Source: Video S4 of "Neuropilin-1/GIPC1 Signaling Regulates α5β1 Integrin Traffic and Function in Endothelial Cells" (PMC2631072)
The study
The authors examine how Nrp1, a transmembrane protein, relates to α5β1 integrin, the main cell receptor for the matrix protein fibronectin. They use knockdown, adhesion and internalization assays, and live imaging of tagged proteins.

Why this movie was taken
It is the comparison for another movie in which the activating laser was aimed at Nrp1-positive vesicles. Here a NIH 3T3 mouse fibroblast carries mouse Nrp1 tagged with Cherry (red) and α5 integrin tagged with photoactivatable GFP (green; this tag becomes fluorescent after 405-nm light). The 405-nm laser was aimed at a single spot in an Nrp1-Cherry-positive area devoid of vesicles, and the cell was followed by two-channel time-lapse confocal microscopy. Single merged panel; the target spot is not marked in the frames seen. The printed clock runs from 0 to 79 s over 80 frames, about 1 s apart. No scale bar is given. The paper does not identify the green objects outside the red cell.

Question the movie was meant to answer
After the laser is aimed at a vesicle-free area, what happens to the green integrin signal at that spot and at the cell edge over time?

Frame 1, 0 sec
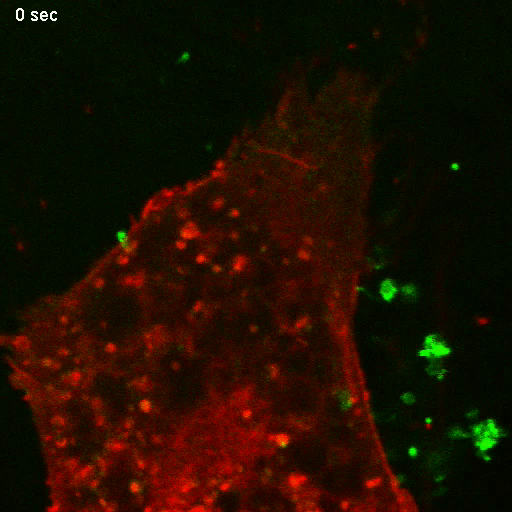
This fibroblast grips fibronectin through α5β1 integrin, and it continually internalizes those receptors and returns many to its surface, so adhesion can be remodelled within minutes. Nrp1, best known as a co-receptor for semaphorins and VEGF, also cycles between plasma membrane and endosomes; the study asks whether it helps handle this integrin.

Nrp1-Cherry shows both pools here. It outlines the cell margin, including the tapered, ruffled protrusion, and fills many round vesicles through the cell body, probably endosomes. A denser, diffuse zone deeper in the cell may be a Golgi or recycling region, though no marker confirms that.

α5-PA-GFP reports only molecules already photoactivated, so a dim signal does not mean little integrin. At time zero the cell is mostly dark in this channel, with weak signal on a few Nrp1 vesicles and a faint patch just inside one flank. That patch could be activated integrin or out-of-focus material, and I cannot assign it to the laser target. The bright clumps outside the cell are unidentified and make a poor baseline.

Lighting integrin away from vesicles tests whether activated molecules stay put, spread or reach the edge without starting from an Nrp1 vesicle. One frame cannot yet show movement.

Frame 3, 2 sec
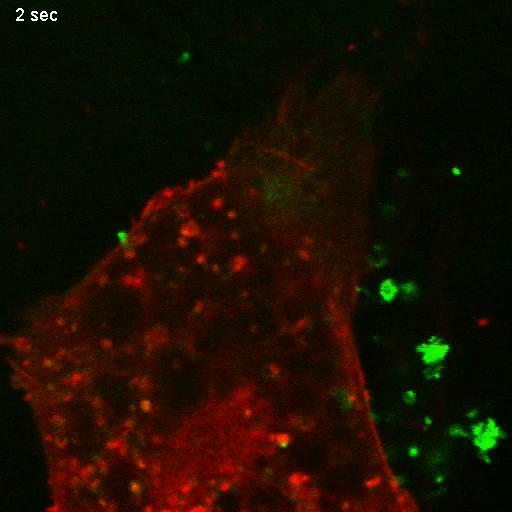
The laser has now switched on a local pool of α5-PA-GFP, and the pool is already spreading. A soft patch appears at 1 s in the vesicle-free base of the protrusion; its sudden appearance there marks the probable target. The flank patch noted earlier was present beforehand and barely changes, so it is probably not the activated spot.

Between 1 and 2 s the patch's centre loses nearly half of its added α5 signal while the patch widens by about a third, and the total stays almost the same. Bleaching would dim the patch without widening it, so most of this early fall is integrin moving outward. The lack of any vesicle-like outline fits receptor dispersed in the thin cell's plasma membrane, where molecules not held by fibronectin or the cytoskeleton slide sideways. In mouse fibroblasts, single β1 integrins diffuse freely more often outside focal adhesions than inside them (PMC8149821). Small carriers below resolution could contribute.

Nrp1-Cherry also dims in the protrusion, probably by bleaching. No α5 signal has built up at the nearby margin, and no labelled vesicle leaves the spot.

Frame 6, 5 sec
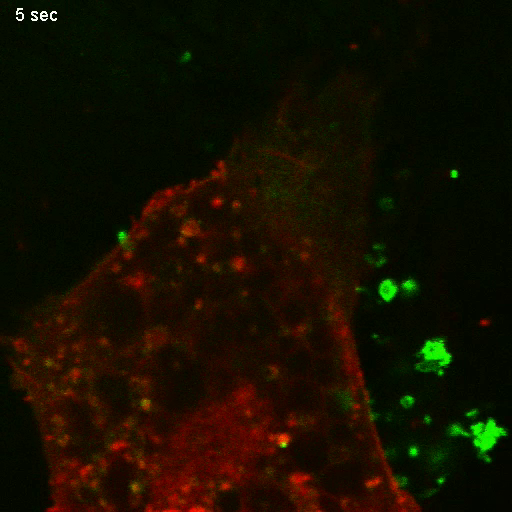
The activated α5 pool keeps dispersing: from 2 to 5 s its centre loses about half of its remaining added signal and the patch widens by another third, while the total stays within about 10%. Membrane just outside the original patch brightens meanwhile. Integrin is therefore moving outward rather than only bleaching, which favours a mobile fraction sliding through the plasma membrane over integrin locked into adhesions, which would probably have stayed as fixed, sharp streaks.

Part of the protrusion's richer α5 look is this spreading pool; its outer end gains no α5 and only looks richer because Nrp1-Cherry dims. On peripheral vesicles the α5 gain is still too slight to separate from the Cherry loss. A few faint α5 specks appear within the protrusion at 5 s, too weak to call carriers.

Most Nrp1 vesicles only jostle in place, and one beneath the dorsal-looking ruffled margin shifts slightly. No α5-bearing vesicle is seen leaving the spot, and the protrusion's edge gains no distinct α5 band. The clumps outside tumble and change outline independently of the cell, as loosely attached material would.

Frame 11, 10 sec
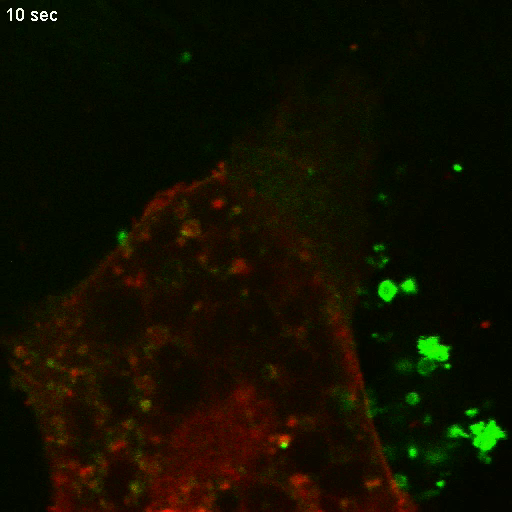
The activated α5 pool spreads more slowly now: the haze at the base of the protrusion broadens and flattens further between 5 and 10 s but is still visible. A shallowing gradient would do this as mobile integrin mixes through the membrane.

A second process is emerging. α5 signal itself, not just its balance with Cherry, begins to rise on vesicles and where the flank meets the protrusion, well away from the spot. Such a widespread rise is hard to draw from one small pool; the light used for imaging may be slowly switching on more PA-GFP. The protrusion's own edge gains no α5 band.

One α5 speck farther out in the protrusion shifts slightly through about 8 s and is gone by 10 s. Another, just outside the activated area, becomes clear at about 6 s and stays put. Neither can be followed along a path from the spot, so they could be small carriers, membrane clusters or material above the cell. Nrp1-Cherry keeps fading throughout, including in the protrusion's linear fold.

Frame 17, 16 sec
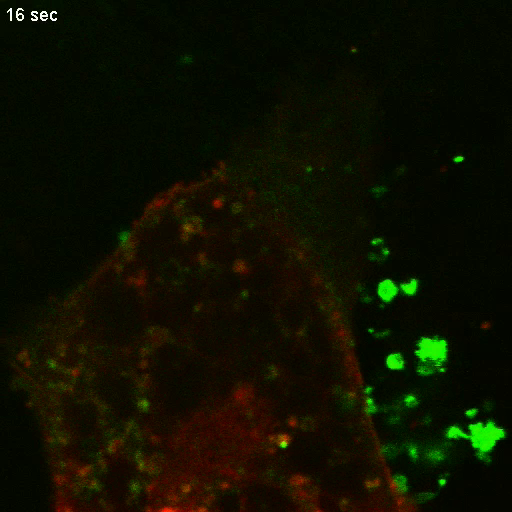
The activated α5 pool has almost lost its peak: by 16 s the haze at the base of the protrusion is scarcely brighter at its centre than around it. Continued mixing into the surrounding membrane fits this slow decline, with some bleaching likely.

Elsewhere α5 signal rises. A diffuse α5 band develops just inside the flank where it meets the protrusion, and it is now slightly brighter than the spot's own centre; vesicles on the opposite side also brighten. Diffusion runs downhill, so it would not by itself pile integrin up there above its source, although folded or stacked membrane could hold more receptor per area. Slow activation by the imaging light throughout the cell is a likelier explanation.

The α5 speck near the activated area remains almost in place, making it a persistent object rather than noise. Its near immobility argues against a carrier in rapid transport; a tethered vesicle, an integrin cluster or debris on the cell could look the same. Fainter specks beside it have no traceable origin.

Farther down the flank, bright material lies outside the Nrp1 outline among unidentified clumps, one of which sharpens nearby as if entering focus. That material is not evidence of integrin reaching the edge. Nrp1 vesicles mostly stay put.

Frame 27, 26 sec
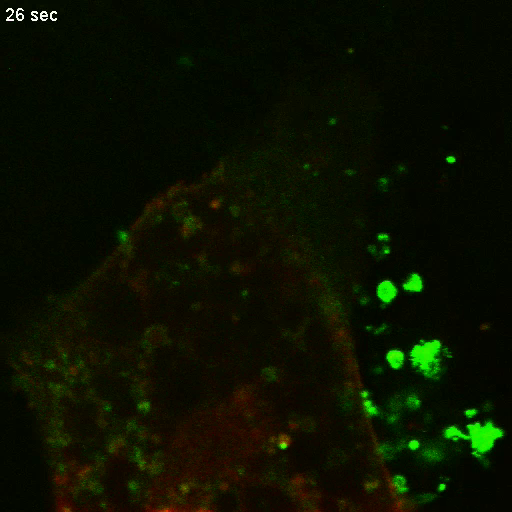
The activated α5 pool has levelled off: by about 20 s the old spot is no brighter than the membrane around it, and no edge band or labelled vesicle emerges from the protrusion. The mobile integrin has probably mixed so widely that no local gradient remains.

The rest of the cell keeps gaining α5 signal. Vesicles across the cell brighten, and the band where the flank meets the protrusion grows clearly brighter than the old spot. Summed over the cell, the gain is already several times the whole pool lit at 1 s, so redistribution from that spot cannot supply it. The imaging light probably activates PA-GFP everywhere, revealing integrin that was already there. Nrp1-Cherry has meanwhile lost about three quarters of its signal, probably by bleaching.

The speck near the activated area stays almost in place, again unlike a carrier in fast transport. From about 21 s a speck is clear farther out in the protrusion, close to where one was seen at 5–8 s, so the same object may have returned to focus. The material along the lower flank stays put beside the margin, as adherent debris might.

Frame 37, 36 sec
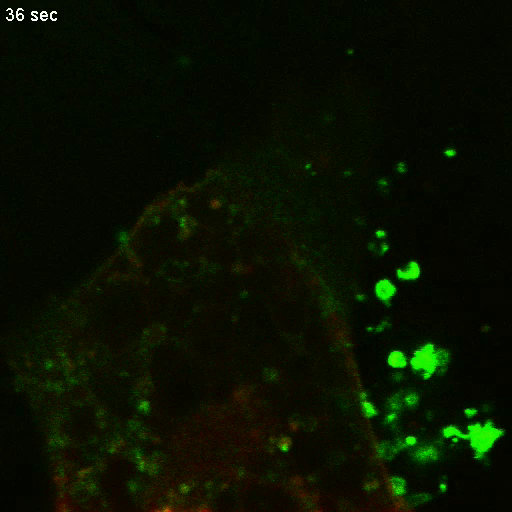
The activated α5 pool shows no new redistribution: the haze across the protrusion base is about as faint and even as at 26 s, and no α5 band forms at the protrusion's edge. That fits a mobile fraction already well mixed. The band along the near flank persists without growing, whereas vesicles and the opposite margin continue to brighten in α5, as cell-wide activation by imaging light would produce.

The speck near the activated area stays put. The one farther out fades almost in place by 36 s, so it probably left focus or bleached rather than travelled to the edge.

The cell's membrane is still active. On the flank opposite the large clumps, a short Nrp1-positive line now runs inward from the margin, where there was only a blurred patch at 26 s. It could be a membrane fold or a tubular endosome; nothing shows it pinching off. Just inside it, weak α5 signal traces a loose ring that was faintly visible from about 16 s and broken at 26 s, perhaps a large vesicle or a group of small ones. Both lie far from the probable target, with no α5 track linking them to it.

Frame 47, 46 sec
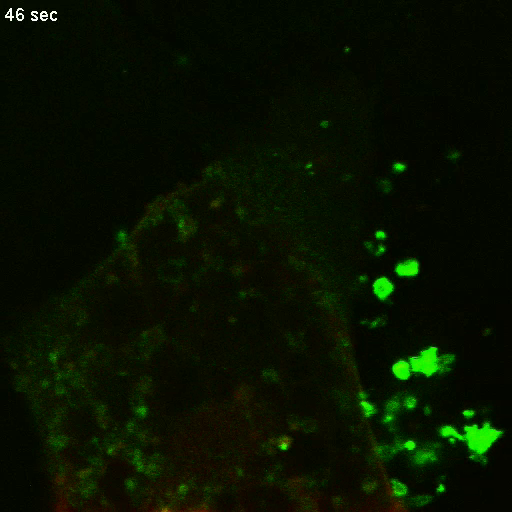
The activated α5 pool remains spread through the protrusion without collecting at its edge: the haze over the base is about as faint and even as ten seconds ago, and no departing carrier appears. With the gradient gone, further diffusion would change nothing visible. The speck near the activated area is still in place, so it behaves like something tethered. Vesicles and the opposite margin gain a little more α5 signal, more slowly than before.

The outer speck reappears by 38 s and persists near its old position, so its earlier loss was probably a focus change rather than bleaching; it still has no track from the target.

On the opposite flank, the short line running in from the margin persists through 46 s. Its Nrp1-Cherry fades, but α5 signal now follows the same course, so both proteins lie along it, as expected of a plasma-membrane fold. A second Nrp1 line deeper in, roughly parallel to the margin, breaks up into a patch by about 41 s. No vesicle is seen pinching from either. The α5 ring beside them stays put. Outside the cell, a round body comes to touch its larger neighbour, showing these objects are loosely held, independent of integrin traffic in the cell.

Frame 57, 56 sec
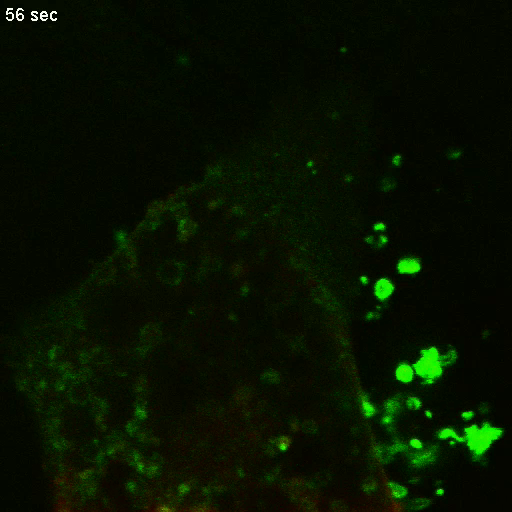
The activated α5 pool stays dispersed: the haze over the protrusion base remains faint and even, with no α5 band at the protrusion's edge and no carrier leaving the area. The flanks and vesicles keep the α5 signal they have gained across the cell, which now rises only slowly, perhaps because new activation is nearly balanced by bleaching.

The α5 specks beside the activated area, a brighter one and a weaker companion, hold position as tethered objects would. The outer speck instead dims while drifting a short way outward, then sideways. It is therefore less firmly held than its earlier steadiness suggested, and could be a slow vesicle, a surface cluster or loose debris leaving focus. Its motion is not a track from the target.

Inside the opposite flank, the weak α5 ring now looks like a more continuous circle. This favours one large vesicle with integrin in its limiting membrane over a group of small ones; a slight focus change probably helped reveal it. The α5-bearing line from the margin persists beside it. Nothing connects either to the activated pool.

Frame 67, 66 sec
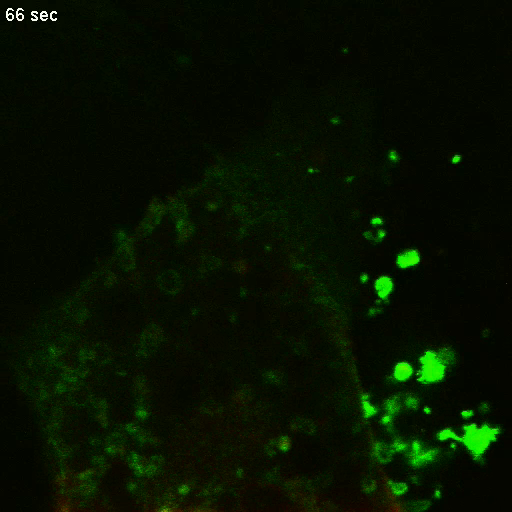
The activated α5 pool shows no new redistribution: a weak haze still spreads over the protrusion base, and no α5 band builds at the protrusion's edge. The wider α5 rise across the cell has almost stopped. At this late stage little net movement is expected from a well-mixed membrane pool, although weak signal could hide slow exchange.

The large α5-ringed vesicle inside the opposite flank keeps its circular outline while shifting slightly deeper into the cell, supporting a single membrane-bound compartment. Nearer the margin, the α5-bearing line widens by 66 s into a small pouch-like loop, which could be a fold opening or tilting into view. Deeper in the cell, an Nrp1 vesicle retains α5 signal and a neighbouring one shows a clearer ring. Both proteins can therefore occupy the same compartment, but weak α5 signal was on some Nrp1 vesicles from the start, so this is not evidence of uptake from the spot.

The paired specks near the activated area shift a little and change their arrangement, so they are not rigidly fixed. The outer speck brightens again after about 63 s, probably by returning to focus. Neither follows a directed path to the edge.

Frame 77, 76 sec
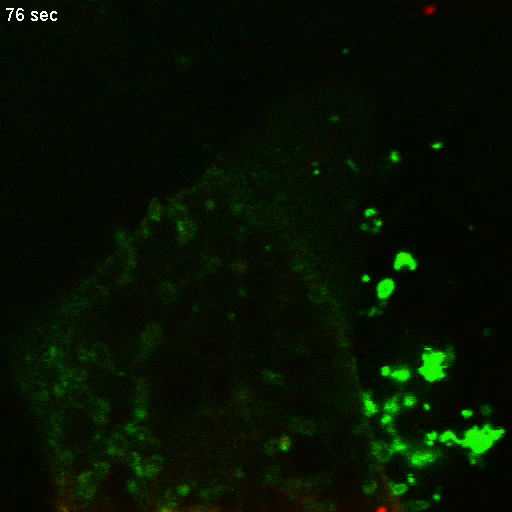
The activated α5 pool ends this interval as it began: the faint haze over the protrusion base does not concentrate, and the protrusion's edge gains no α5 band. Over more than a minute, integrin lit away from vesicles shows early dispersal but no visible collective delivery to that edge; the α5 signal that has risen across the rest of the cell could hide small or slow delivery.

The large α5-ringed vesicle inside the opposite flank keeps its circle to about 69 s, then becomes a weak, nearly filled disc. The focal plane probably now grazes its membrane, since no fragments or tubules emerge, though collapse or fusion cannot be excluded. Nearer the margin, the α5-lined loop lengthens inward. The deeper Nrp1 vesicle retains its α5 signal.

The paired specks near the activated area pivot about each other, and a neighbour nearer the flank lengthens and shifts outward, with no sustained run to the margin. Outside the cell, one clump opens into a crescent and turns, as a loose hollow or folded body would. A compact Cherry-only spot enters from the edge of the imaged field at 75 s, well away from the cell. Its brightness contrasts with the heavily faded cell, as expected of material drifting in from outside the scanned, bleached area; it is not seen leaving this cell.

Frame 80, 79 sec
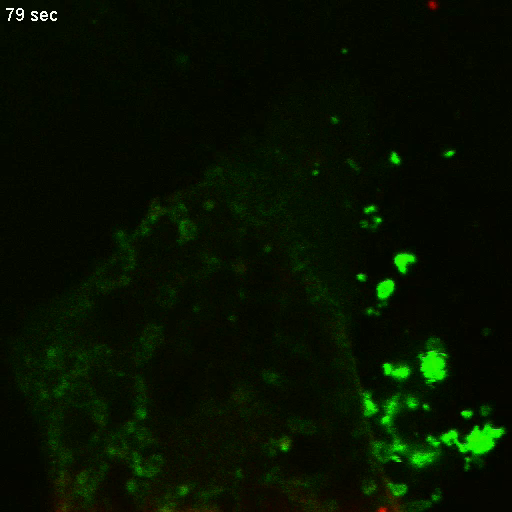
The activated α5 pool ends the movie dispersed: the haze over the protrusion base stays faint and even, and no α5 band forms at the protrusion's edge. Light given away from vesicles thus produced an early local loss, best explained by mobile integrin mixing through the membrane because the patch widened as it dimmed, with no visible collective delivery to that edge over 79 s. Slow or small-scale delivery remains possible beneath the cell-wide rise in α5 signal, and this movie alone cannot show what integrin starting from an Nrp1 vesicle would do.

The specks near the activated area hold position, and the deeper Nrp1 vesicle keeps its α5 signal. A faint ring shows again inside the opposite flank at about 77 s, then weakens. If it is the same vesicle, loss of focus explains its earlier blurring better than collapse. Beside it, α5 outlines a broad loop joined to the margin, probably folded membrane.

Outside the cell, the crescent turns, a small body drifts farther away, and the Cherry-only spot moves back toward the edge of the field, so it is not firmly attached there.

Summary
Α5β1 integrin grips fibronectin and cycles between the fibroblast's surface and its endosomes. Nrp1-Cherry marks the cell margin and many vesicles (0 s), but loses about 80% of its signal by 36 s, probably by bleaching. α5-PA-GFP reports only photoactivated molecules. A diffuse α5 patch appears at 1 s in the vesicle-free base of the protrusion, probably the laser target. From 1 to 5 s its centre loses nearly three quarters of the added signal while the patch almost doubles in width and its total stays within about 20%. That is outward movement more than bleaching, most simply mobile integrin diffusing through the plasma membrane. By about 20 s the spot no longer stands out, and no α5 band builds at the protrusion's edge through 79 s. α5 specks near the target jostle or pivot without a directed run. Meanwhile α5 signal rises on vesicles and along both flanks, mostly before 46 s, by far more in total than the pool lit at 1 s. Imaging light probably activates PA-GFP across the cell. A large α5-ringed structure, loosely visible from 16 s and clearest at 56–66 s, lies inside the opposite flank, far from the target.

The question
The movie answers this partly. At the probable target, α5 signal appears at 1 s, spreads and dims over 1–16 s and changes little from 20 to 79 s. The protrusion's edge gains no distinct band, and no labelled vesicle is seen travelling there (10, 36, 56 and 79 s). The flanks do gain α5, and where the near flank meets the protrusion the signal exceeds that at the spot by 16–26 s. Diffusion from a weaker source would not by itself do this, and no track connects the two. The early dispersal is therefore clear, and lateral diffusion is its best explanation. The unmarked target and the cell-wide rise leave small or slow delivery possible. In the companion movie the lit signal on vesicles stays compact beyond 16 s, but α5 also rises across that whole cell, so later edge signal there needs the same caution.

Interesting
1. α5 signal rises on vesicles far from the target from about 10 s, and the whole-cell gain is over ten times the pool lit at 1 s. Loss of overlapping Cherry is too small an effect to explain it, and the spot cannot supply it. Slow activation of PA-GFP by imaging light is likely; I am confident of the rise, less so of its cause. Imaging without the 405-nm pulse and varying the imaging laser power would test this.

2. The bodies outside the cell brighten over about the first 20 s. They may carry PA-GFP, perhaps as shed membrane or cell remnants, although autofluorescent debris coming into focus could look similar. My confidence is low. Untransfected cultures, a membrane dye and α5 antibody staining would distinguish these.

3. The α5-ringed structure inside the opposite flank (clearest at 56–66 s) could be a macropinosome or large endosome carrying integrin. I am moderately confident that it is one compartment, but unsure of its type. Fluorescent dextran uptake, Rab5 and Rab7 markers and rapid z-stacks would test this.

